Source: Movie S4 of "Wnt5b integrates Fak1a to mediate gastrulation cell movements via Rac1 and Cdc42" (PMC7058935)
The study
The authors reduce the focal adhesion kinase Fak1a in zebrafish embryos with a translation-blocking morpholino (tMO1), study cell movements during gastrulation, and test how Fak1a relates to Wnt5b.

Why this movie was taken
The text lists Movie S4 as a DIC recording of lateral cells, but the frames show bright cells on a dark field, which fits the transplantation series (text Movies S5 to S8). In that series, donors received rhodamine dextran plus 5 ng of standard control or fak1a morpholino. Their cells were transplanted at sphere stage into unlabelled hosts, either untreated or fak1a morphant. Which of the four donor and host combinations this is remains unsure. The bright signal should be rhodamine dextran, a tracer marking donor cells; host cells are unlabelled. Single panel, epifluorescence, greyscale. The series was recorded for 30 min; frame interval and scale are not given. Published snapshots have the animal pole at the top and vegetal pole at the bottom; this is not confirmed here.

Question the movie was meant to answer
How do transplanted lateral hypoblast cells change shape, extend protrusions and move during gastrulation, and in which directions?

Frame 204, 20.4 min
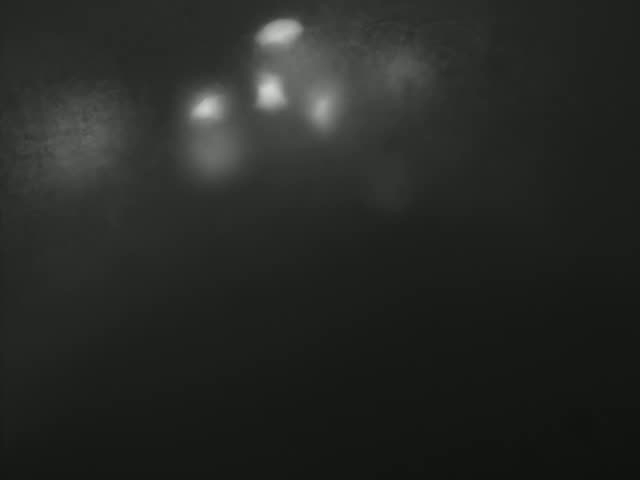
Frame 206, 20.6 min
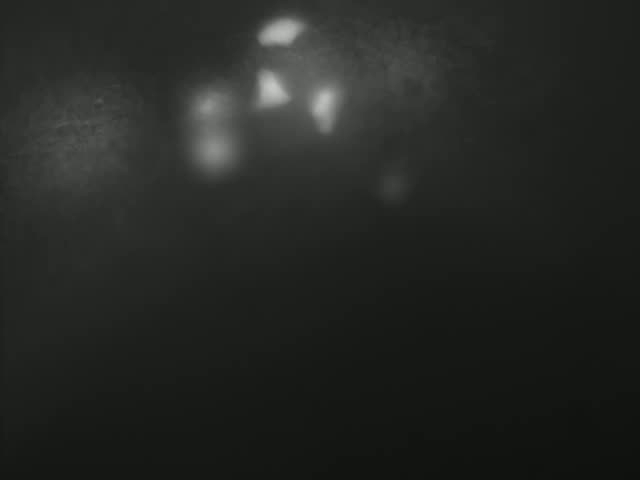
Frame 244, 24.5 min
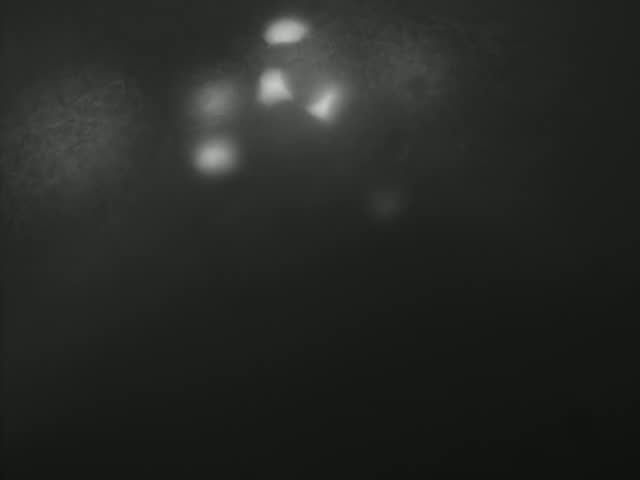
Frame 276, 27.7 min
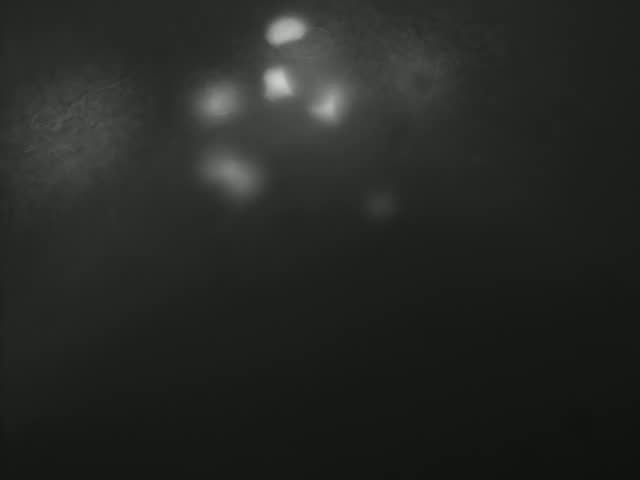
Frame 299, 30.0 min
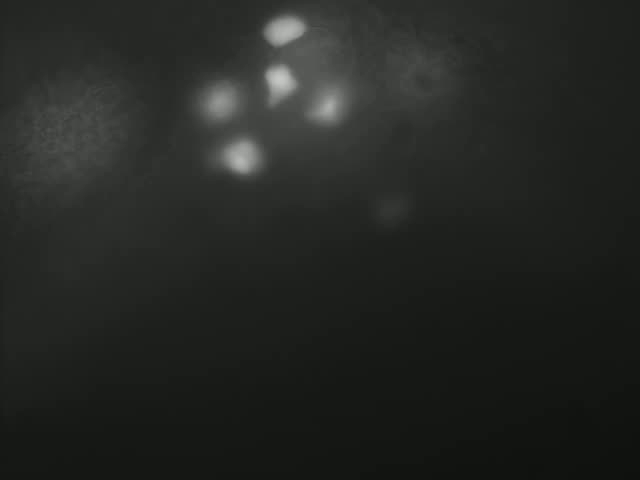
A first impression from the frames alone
One donor throws its cytoplasm between opposite ends within tens of seconds. The dextran-filled bulk lies at the end away from the sharp donors at about 26.5 min, forms a compact mass at the opposite end by 27.4 min, and lies along nearly the other diagonal by 27.7 to 28.2 min. No other donor redistributes its contents so strongly. Large blebs and rotating 'circus' lobes are known in dissociated or early fish and amphibian embryonic cells, but a two-ended exchange in tissue is less expected. It could reflect an unstable polarity axis, with contractile pressure alternating between weak cortical regions. A tumble or early division seen in projection could look similar.

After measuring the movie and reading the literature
One transplanted cell lurches about its own width
In one fish embryo, one of five followed transplanted cells spent about three minutes bulging, lurching and going in and out of focus before settling about one cell width away, which resembles the known tumbling of young embryonic cells and does not show cytoplasm being thrown back and forth between two ends.

The tests that would name the mechanism cannot be run: there is no membrane, actin, nuclear or death marker and no depth series. What follows is one event in one of five followed donors.

During gastrulation, young mesendoderm cells move with actin-rich protrusions and also form blebs. The movie asks how transplanted cells behave; by eye it matches Figure 6b, control donors in a Fak1a-poor host.

One donor sits out of focus below the sharp cells for most of the movie. After a refocus at frame 206 it is round and moves little. From about frame 239 bulges appear on changing sides. At frames 257 to 266 a larger lobe extends lower left, with a tail behind. The mass then lies lower right, upper right by frame 272, blurred along the other diagonal at 276 to 281, and compact on the right from frame 284. The sequence of positions the first reader described is real. Each distinct image covers about 10 seconds.

Its meaning is weaker. The two ends are anticorrelated (r=-0.80), but a rigid blob moved along the measured path gives -0.90. There is one switch, with no return. A trailing lobe above that null shows brief two-lobed deformation. The cell probably changed depth: its area doubled and recovered while neighbours stayed sharp (CV at most 0.039, target 0.143). Against this, frame-to-frame sharpness shares a component with two neighbours (0.56 and 0.36).

The centroid moved about 26 pixels in 40 seconds and settled 31 pixels away, about 14 micrometres by my scale estimate. The other four followed donors reached at most 7.3 pixels in 40 seconds. In three other transplantation movies, 0 of 49 track segments reached 26 pixels, although blurred donors are poorly followed and a larger single step would break a track. One small speck in this movie also shifted suddenly.

The best reading, about 65%, is a short bout of bleb-like bulging and tumbling by a loosely held cell. The nearest known result is PMC5010735: transplanted mesendoderm cells tumble with randomly placed blebs. Blebs travelling around isolated cells (PMC2994655) and fast amoeboid transplanted cells (PMC4328143) are also known. Early division remains possible because two substructures appear in the last frames, as does a dying or pushed cell.

The source passages read and Figure 6 do not describe the event; the supplementary PDF was searched by keyword only. A possible link to the Fak1a-poor host is unsupported: the other morphant-host movie showed none in 19 segments.

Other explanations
Two-ended transfer of cytoplasm from an unstable polarity axis, 8%. For: a trailing lobe at f272-274 above the rigid-blob null. Against: one switch, at least three directions, no return after f284. Not testable without membrane or 3D.
Dying cell, or loose cell passively pushed by unlabelled neighbours or fluid, 13%. For: abrupt lurches and a round end shape. Against: no fading or fragments seen in this cell; fitted flux does not collapse. No death marker and hosts are invisible.
Mitosis or early cytokinesis, 9%. For: compact round shape at f284-292 and two substructures at f294-299. Against: no lasting furrow or separated daughters, but the file ends there.
Focus or stage artefact alone, 3%. For: refocus at f206; shared sharpness changes with C (0.56) and A (0.36). Against: neighbours do not move or blur comparably.
Two overlapping donors at different depths, 2%. For: dim lobe beside the bright one at f272-292. Against: single round blur at f206-237.

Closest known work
Nearest, passages opened: PMC5010735. Zebrafish mesendoderm progenitors, including single transplanted cells, alternate runs with tumbles marked by more, randomly oriented blebs and reorientation. Same kind of cell and broad stage. Differs: membrane and actin markers, wild-type or MZoep hosts. What remains new is only one possible instance, without markers, in a fak1a morphant host.
PMC2994655 (passages opened): blebs in prechordal plate cells in vivo and transplanted lateral mesendoderm cells; in isolated control cells some blebs propagate round the circumference (circus movements). Differs: circus movement is in isolated cells.
PMC4328143 (passages opened): fluorescent donors transplanted at sphere stage can become stable-bleb cells near wounds, 8.5 um/min in vivo. Same transplant stage; differs because those cells are polarised and directional, while this one reorients and stops after about one diameter.
PMC12273642 (passages opened): Hoxb genes control blebbing of ingressing mesendoderm; more distant.
Searches for circus movements and for polar oscillation in dividing cells found nothing closer in titles and abstracts.

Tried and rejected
End-to-end anticorrelation was rejected as a test because a rigid moving blob reproduces it. First region totals were dropped because the box cut the target before the event. The first blob fit gave no output; the faster three-blob fit ran but its lobe assignments flip in near-round frames, so lobe splits are not used. Two discs meant for neighbours missed the cells; focus was remeasured with corrected boxes.
Of the long automatic displacements elsewhere, five were inspected: four clustered or diffuse objects show no visible lurch; one small speck in the main movie does shift about 10 px at f51-52, so a sudden shift is not wholly unique to the target. Two diffuse-patch tracks in the main movie (24.5 and 32.9 px) were explained from the stable patch centroid, not inspected individually. Late displacements in file S6 (14-18 px at f289) coincide with the sequence restarting at f296. The linker accepts only steps under 22 px, so larger jumps would break a track and be missed.

